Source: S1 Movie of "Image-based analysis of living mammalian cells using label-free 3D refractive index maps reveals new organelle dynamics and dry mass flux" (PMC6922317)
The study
The authors use holo-tomographic microscopy, which measures the refractive index of a cell in 3D with low-power 520 nm light and no dyes, and develop image analysis to measure cells and organelles in the images over time.

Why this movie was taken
It is a long recording of unlabelled, untreated mouse embryonic stem cells (label "mESCs"), grown on vitronectin-coated glass at 37°C and 5% CO2. It was used to test how well small structures and whole cells can be followed. There is one greyscale panel and no fluorescent marker: grey level reports refractive index, apparently brighter where it is higher. The frames are probably 2D projections of 3D volumes, but the caption does not say so. The printed clock (apparently h:min:s) runs from 00:00:00 to 09:57:00. The caption gives 4 images per min; the file holds far fewer distinct frames, about one per 2 min. No scale bar is visible; the microscope's stated full field is 90 × 90 × 30 µm.

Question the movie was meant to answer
What do the cells and their internal structures do over about 10 h, and can they be followed without labels?

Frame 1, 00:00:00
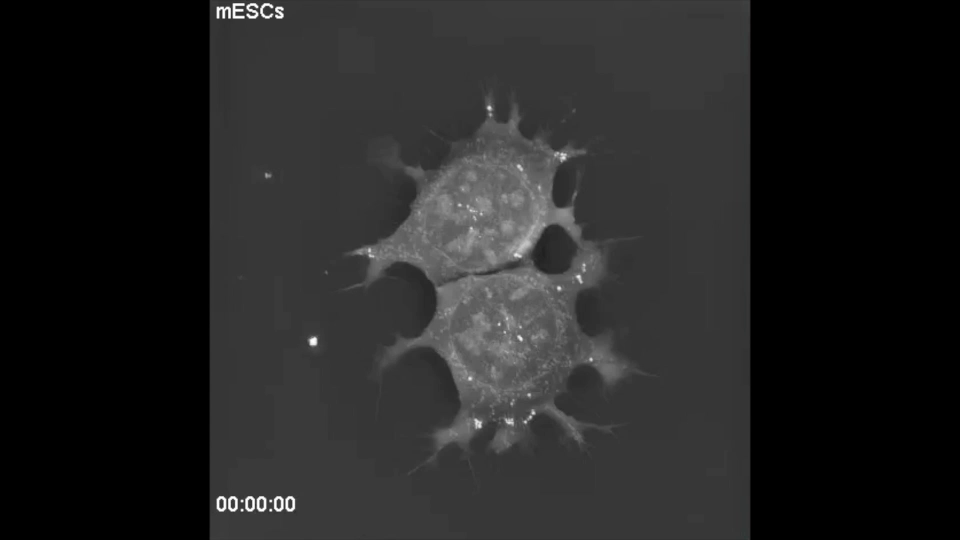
Two mouse embryonic stem cells sit side by side, both in interphase: each has an intact nuclear envelope, seen as a thin rim around a large nucleus that fills much of the cell body, as is typical of pluripotent cells. Without dyes, contrast comes from refractive index, which mostly follows how densely protein and lipid are packed. The dense patches inside the nuclei are therefore probably nucleoli, the sites of ribosome production, perhaps with some clustered heterochromatin. The brightest puncta, at the cell edges and over the nuclei, are probably lipid droplets; in a projection, those over a nucleus may lie above or below it. The finer cytoplasmic grains probably include mitochondria and other vesicles.

The cells are spread and pulling on the vitronectin, which cells generally grip through αv integrins. Their margins curve inward between anchored, tapering protrusions, the shape expected when contractile cortex is stretched between adhesions, and fine filopodia or retraction fibres extend from the tips. The pair touch at their flanks, but a narrow cleft still separates much of their facing borders, so their contact is incomplete.

Mouse ES cells commonly divide about every 12 h, so ten hours could capture mitosis as well as migration, changing contact and organelle traffic. Similar size and closeness suggest sisters, but one frame cannot show that.

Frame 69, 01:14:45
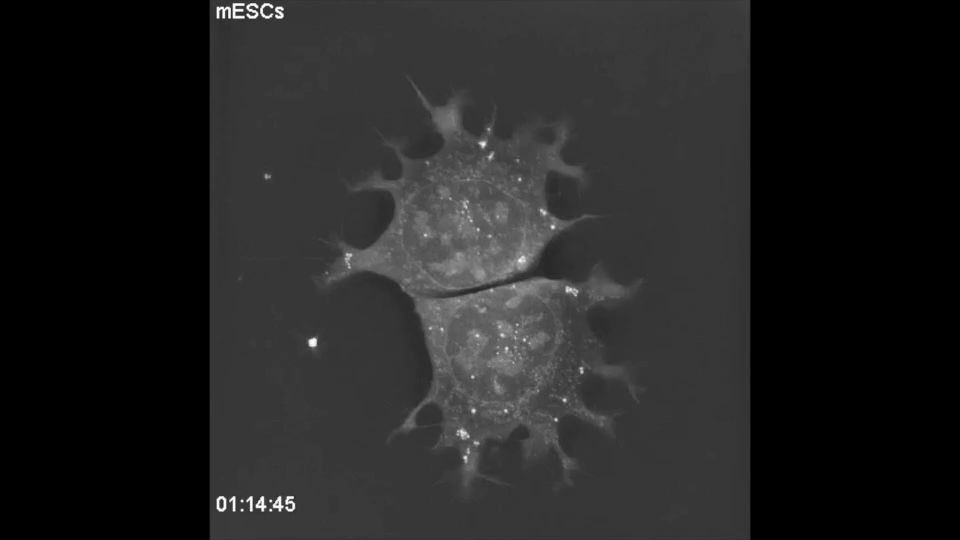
Both cells stay in interphase and keep probing the vitronectin without migrating: their margins are remodelled over and over while the nuclei shift only slightly. Individual protrusions broaden, thin or vanish within about 12 minutes. The lower cell, for instance, pulls one flank extension back to a bulb-tipped stalk, pushes out new ones there, and now has a smooth, inward-curved edge in their place. This probably reflects actin-driven extension competing with actomyosin contraction, with only some adhesions lasting. Because protrusions point outward on nearly every free side, neither cell has a single leading edge.

The cells' contact is just as changeable. The protrusions that enclosed a gap on one flank separated early, while the opposite flank opened and then closed again. The central cleft persists, so cadherin adhesion, if engaged, has not zipped the borders together.

Dense puncta remain clustered over both nuclei and near the edges, which suits long-lived lipid droplets better than short-lived vesicles.

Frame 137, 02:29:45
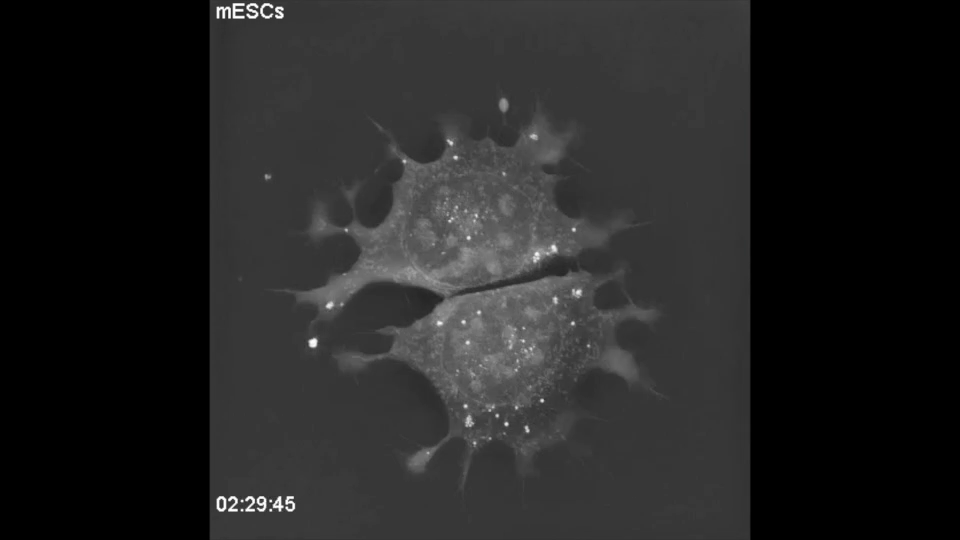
The cells' contact opens at one flank while both remain in interphase, their nuclear envelopes and probable nucleoli intact. The lower cell re-protrudes from the flank that had become smooth: a thin extension appears beside the contact within about 12 minutes, branches, and becomes a broad-based arm. As the upper cell stretches its own arm outward beside it, the notch between the cells deepens, leaving only a narrow contact at that end. The facing borders behind the notch stay closely parallel along their thin cleft, so the cells are not parting altogether. Opposing traction on the vitronectin probably peels apart weak cell-cell adhesions. On the other flank, protrusions briefly bridge the gap but do not hold it closed.

Retraction can be fast: a broad protrusion on the upper cell collapses within about 12 minutes, leaving a dense bulb on a thread, probably cytoplasm trapped at a still-adherent tip.

Fine puncta over the upper nucleus gather into a tighter cluster. Dynein-driven transport toward the centrosome could do this, so some may be lysosomes or other endosomes rather than the lipid droplets I favoured earlier.

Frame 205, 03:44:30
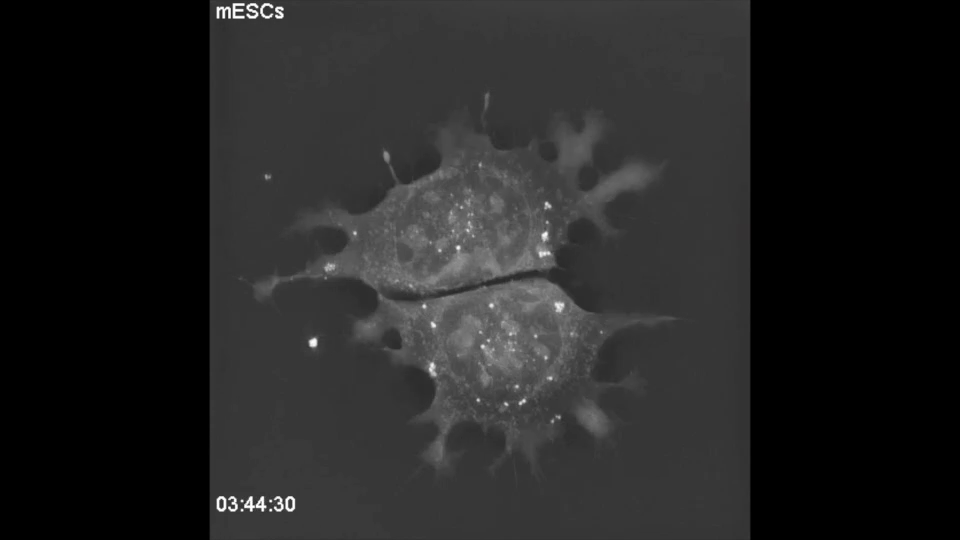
The cells close up their shared border again. Protrusions bridge the deep notch by 02:55, but it has reopened by 03:19. Between 03:32 and 03:44 the upper cell spreads along its neighbour and the lower cell broadens to meet it, so their facing edges now run closely parallel beyond the old notch. A thin low-index cleft still runs between them, so this is close apposition rather than a sealed junction. Contact probably depends on where each cell's protrusions hold at the time.

The upper cell reshapes asymmetrically. Its outer shoulder pulls in to a smooth edge, leaving a bulb on a stalk, while new broad arms extend from the opposite shoulder. Both nuclei stay intact and move little, and the upper one keeps its pattern of nucleoli to within about 10° of its starting orientation. Margin remodelling therefore neither drags nor spins this nucleus, and both cells are still in interphase.

The fine puncta over the upper nucleus loosen and regroup but never scatter far, consistent with microtubule-based retention near the centrosome. Larger dense clusters enter a long arm at 03:19, so some organelles follow the cytoplasm into protrusions.

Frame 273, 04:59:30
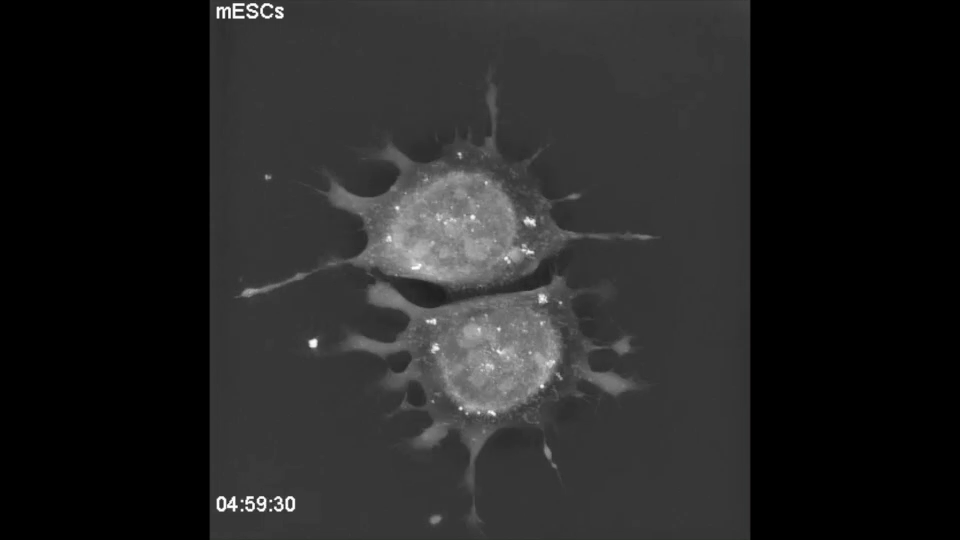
Both cells gather into thicker bodies, but on different schedules. The lower cell compacts first and gradually: from about 04:00 its nuclear region brightens and becomes rounder while the upper cell stays spread, and it brightens again after 04:50. The upper cell changes late and fast, after an hour of familiar protrusion turnover. Between 04:47 and 04:59 it draws in its broad shoulders, leaving thin, beaded stalks that probably remain anchored to the vitronectin, and its nucleus takes up less area and brightens. This is expected if cortical actomyosin tension gathers the cells into thicker mounds. A focus or projection change could contribute to the last brightening, which both cells share, but not easily to the lower cell's earlier one.

This could be the start of mitotic rounding, but transient contraction or light stress would look similar. The upper nuclear rim is harder to see, yet dense patches persist and no condensed chromosomes are evident, so I cannot call envelope breakdown.

The close apposition of the two borders did not last: the cleft widens toward both flanks, with contact apparently kept mainly by protrusions at its ends. Large dense clusters stay beside the nuclei while the margins withdraw.

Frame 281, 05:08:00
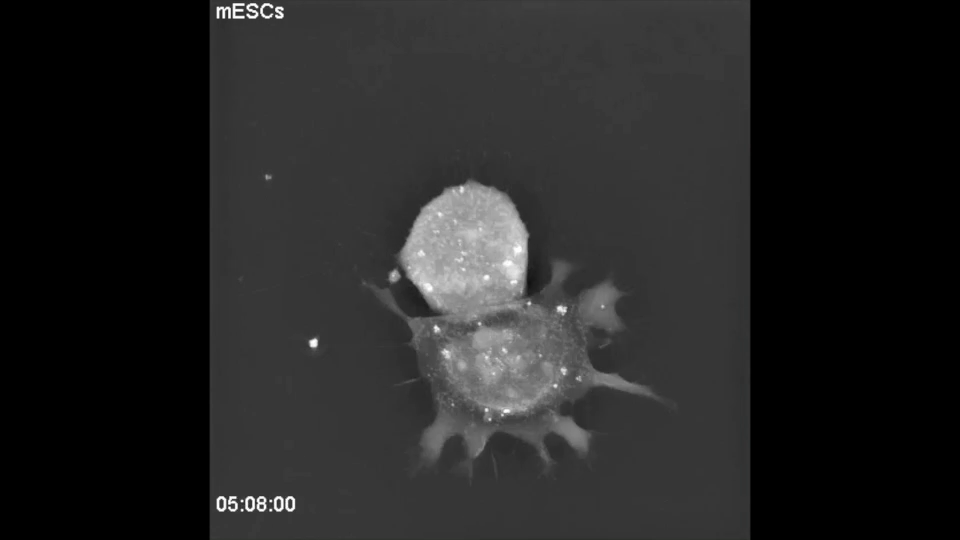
The upper cell is probably entering mitosis: it rounds within minutes while its nuclear boundary disappears. The rim and probable nucleoli, clear at 05:00, are faint by 05:02:45 and untraceable by 05:03:45. This suggests envelope breakdown and nucleolar disassembly, though thicker overlying cytoplasm could hide them and I cannot resolve condensed chromosomes. The broad protrusions retract first, mostly before 05:02:45, leaving thin fibres; then the body keeps shrinking in footprint and brightening to 05:08, as expected of a taller cell. In other mammalian cells, Cdk1 activity weakens integrin adhesions while Ect2–RhoA raises cortical tension (PMC9106588, PMC3763371). The absence of blebbing or fragmentation argues against apoptosis.

The lower cell keeps its nuclear rim and nucleoli, dims again and extends new broad protrusions, so its earlier contraction has relaxed for now. That leaves open whether it too is preparing to divide. Its border meets the rounding cell's flattened base as the cleft narrows, though a gap remains on one flank. This contact probably keeps the upper cell from becoming fully spherical.

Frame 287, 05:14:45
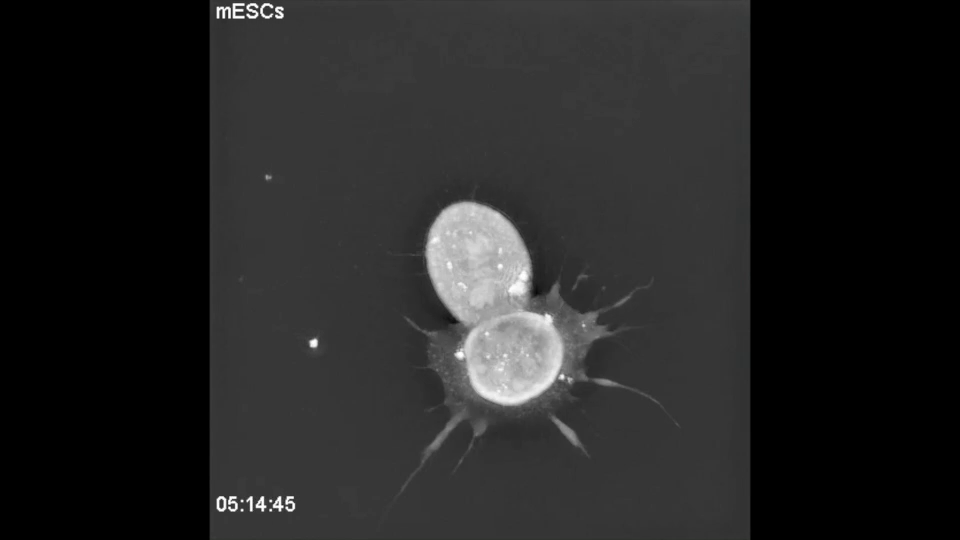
The lower cell now contracts sharply and may be following its neighbour toward mitosis. Its new protrusions collapse into tapered stalks and fibres, leaving a thin, shrinking skirt, while its nuclear region becomes smaller, rounder and thickly rimmed, most clearly after 05:11:30. The probable nucleoli remain visible until about 05:13:45, then fade. Rising cortical tension and nucleolar disassembly in prophase could explain this, and near-synchrony would suit sister cells. The persistent rim argues against envelope breakdown so far, although compacted perinuclear cytoplasm could contribute to it; stress-induced contraction remains possible.

The upper cell smooths its remaining corners into an oval, as expected under a tense cortex, but stays anchored to its neighbour. Two dense patches become clearer inside it; they may be chromosome masses, but they do not steadily separate and no furrow forms, so this is not evidence of anaphase. Its dense puncta gather at one flank near the contact, probably as lipid droplets crowd together.

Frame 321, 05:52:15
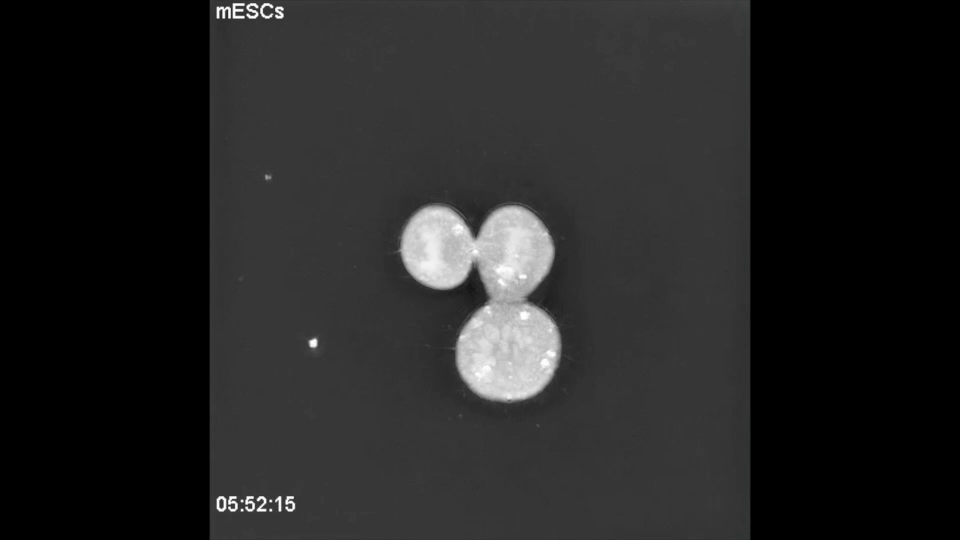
The upper cell has divided, confirming that its rounding was mitotic. It stays round until 05:48:45, with rod-like dense patches, probably condensed chromosomes, scattered inside. At 05:50:15 it is elongated and already indented, with a paler, chromosome-poor zone between two dense masses. By 05:52:15 two daughters each hold a dense bar across the division axis, as expected of separated chromosome sets. Anaphase and most of furrowing therefore fit within about three and a half minutes, some 46 minutes after probable envelope breakdown. Spindle forces and a RhoA-driven actomyosin ring would do this. The daughters still meet at a narrow neck, whose dense spot may be compacted central-spindle microtubules forming a midbody; abscission is not shown.

The lower cell is also in mitosis, making stress contraction unlikely: by 05:21:30 it has rounded and lost its nuclear rim, and from about 05:33 rods fan around its centre, suggesting prometaphase. It started later, so its lack of anaphase need not mean arrest.

The daughter touching the lower cell inherits most of the large droplet cluster, probably because the furrow passed to one side of it.

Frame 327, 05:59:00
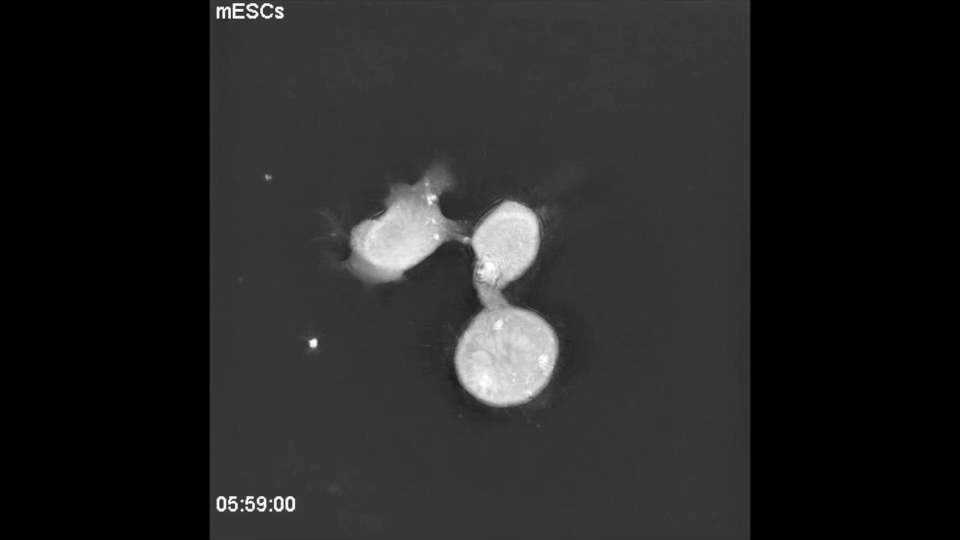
The two daughters are leaving mitosis, but only the outer one re-spreads quickly. Their dense chromosome bars blur from 05:54:30 and can no longer be made out as bars by about 05:56:30. This suggests decondensation and nuclear reassembly, though I cannot resolve new envelopes, and tilt or thicker cytoplasm could also hide the bars. As Cdk1 activity falls, cells generally relax cortical tension and rebuild integrin adhesions. The outer daughter becomes angular among fine fibres, pushes a broad lamella away from its sister by 05:56:30, then spreads on other flanks and pulls away.

The furrow's neck thins to a strand with a dense spot, supporting a midbody; the sisters still appear joined. The other daughter stays compact, tethered to the lower cell by a narrowing stalk, with its droplets packed near the base. That tether may delay its spreading.

The lower cell remains round, with rods still fanned around its centre and no anaphase, consistent with continuing prometaphase.

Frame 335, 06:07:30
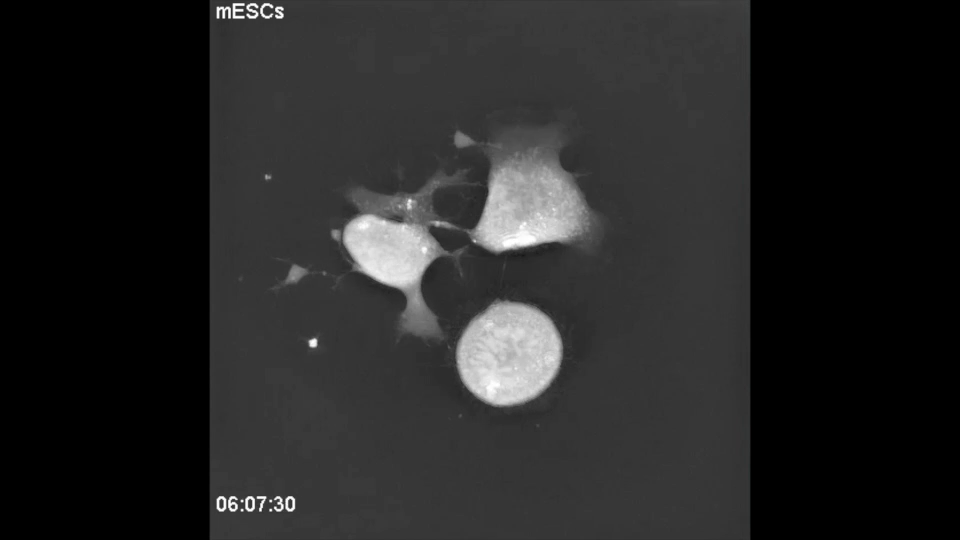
The inner daughter now re-spreads too, breaks free of the mitotic cell and overtakes its sister. It extends a thin lamella from 06:00 and, about a minute later, a rounded lobe, probably a bleb. The lobe starts out optically thin, fills with denser cytoplasm by 06:02:15 and is then taken into the broadening flank instead of being withdrawn, so it probably serves as a leading protrusion. The broad tether gives way between 06:03:15 and 06:04:15, then the cell flattens rapidly away from its neighbour. Protrusion therefore began before release, so the tether probably limited full spreading rather than its onset. Droplets pile against the smooth, inward-curved rear edge, suggesting brief front-rear polarity with a contractile rear.

The outer daughter keeps a compact body while two overextended arms thin into threads, leaving small pads probably still stuck to the vitronectin; a new arm grows toward the mitotic cell. The sisters remain joined by a stretched strand with a dense segment, consistent with an uncut midbody bridge.

The lower cell remains round about 45 minutes after losing its nuclear rim. Its radial rods fit a prometaphase rosette, or a metaphase plate seen end-on; there is no anaphase.

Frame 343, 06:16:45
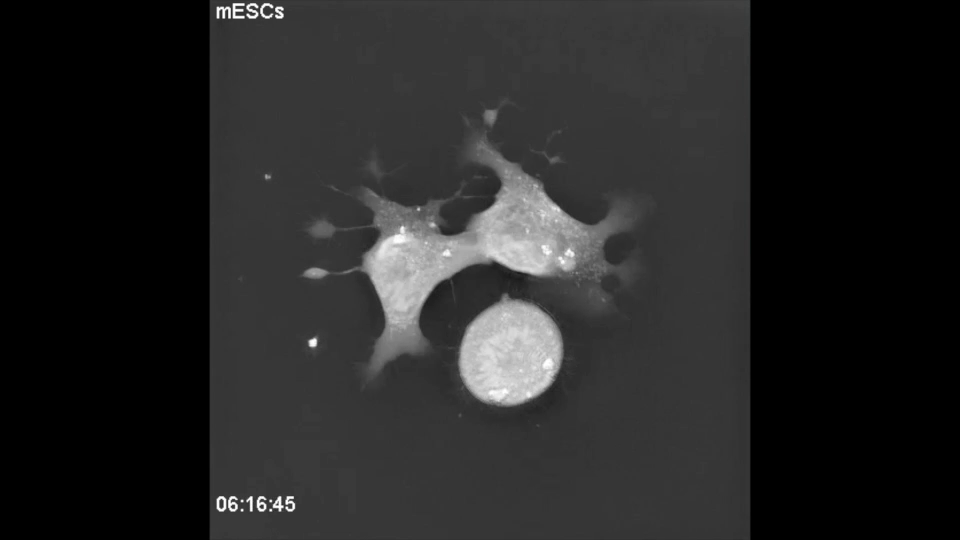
The daughters flatten further and rejoin broadly, although their original bridge has probably come apart. At 06:09 the strand with its dense segment still spans them; by 06:11 that segment is curled against the outer daughter, as if the inner side had let go under tension. Abscission usually takes longer, so mechanical rupture is possible, and I cannot exclude a remaining thin link. The outer daughter then pushes a lamella along a fine strand to its sister, making contact by about 06:13 and broadening it by 06:16:45. This is probably new adhesion, not reopened cytoplasm.

The inner daughter loses its front-rear polarity: its leading lamella narrows into an arm, its rear bulges toward the mitotic cell, and new lamellae form on another flank. Its packed droplets separate after 06:15 as the body spreads. Patchy, rounded central regions in both daughters suggest reassembled nuclei.

The mitotic cell, about 55 minutes after losing its nuclear rim, keeps its radial rods without visible anaphase. That is only slightly longer than its neighbour took.

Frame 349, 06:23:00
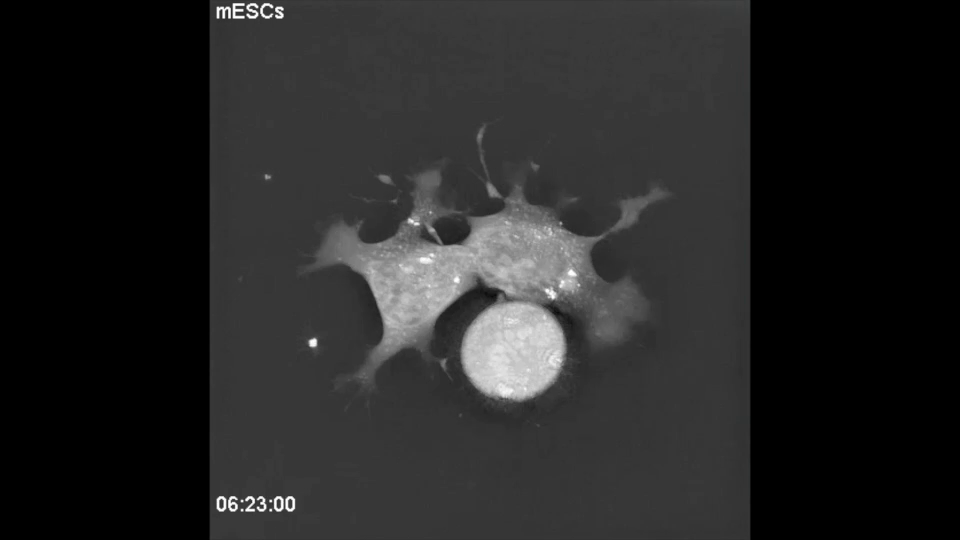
The daughters continue flattening into interphase form, probably with rebuilt nuclei. Their bodies lose optical density as they spread, and a curved boundary around the outer daughter's mottled centre, traceable from about 06:18, fits a reassembled nuclear envelope; dense patches inside may be reforming nucleoli or still-compact chromatin.

The outer daughter replaces its two thread-borne pads with a broad lamella by 06:22, suggesting that old attachment sites can guide re-spreading. The inner daughter's long arm instead collapses to a beaded strand by 06:21, while its former rear and neighbouring lamella advance against the mitotic cell. The sisters' contact thickens beside a small gap, across which a rod with a swollen middle becomes exposed; this may be the midbody remnant, retained by the outer daughter.

The mitotic cell stays round about an hour after losing its nuclear rim. Its radial rods persist to 06:21, then give way to rounder patches by 06:23. Its chromosomes may be tilting or separating along the viewing axis, but a focus change could look similar, and no elongation or furrow establishes anaphase.

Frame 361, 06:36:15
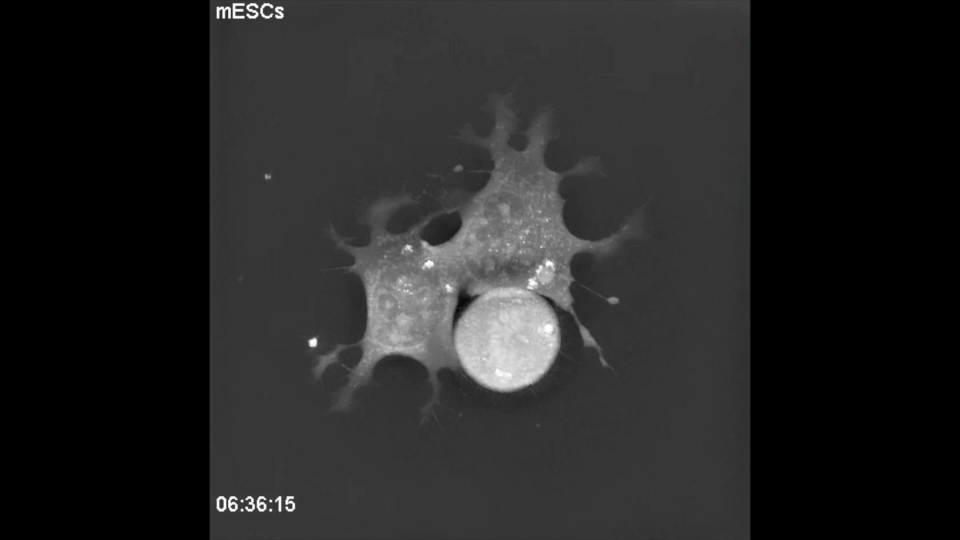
The daughters now look firmly in interphase, while the neighbouring cell's mitosis is becoming prolonged. Curved nuclear boundaries show in both daughters by 06:34-06:36, and the mottled centres resolve into a few rounded dense bodies on a paler background. This fits rebuilt envelopes, decondensing chromatin and reforming nucleoli, although flattening also makes these structures easier to see.

The inner daughter becomes polarised away from the mitotic cell: a broad lamella advances from about 06:27, then narrows into several arms by 06:36. Its fine puncta spread into the elongating body, while the large droplets stay behind, ringing a rounded inclusion I cannot identify. The outer daughter extends a lamella that nearly closes the cleft beside the mitotic cell.

Radial rods are visible again in the mitotic cell from 06:25, so the rounder patches at 06:23 were probably not chromosome separation. About 75 minutes after losing its nuclear rim it shows no anaphase, clearly longer than its neighbour took. Delayed spindle attachment sustaining the checkpoint could explain this; light stress is another possibility.

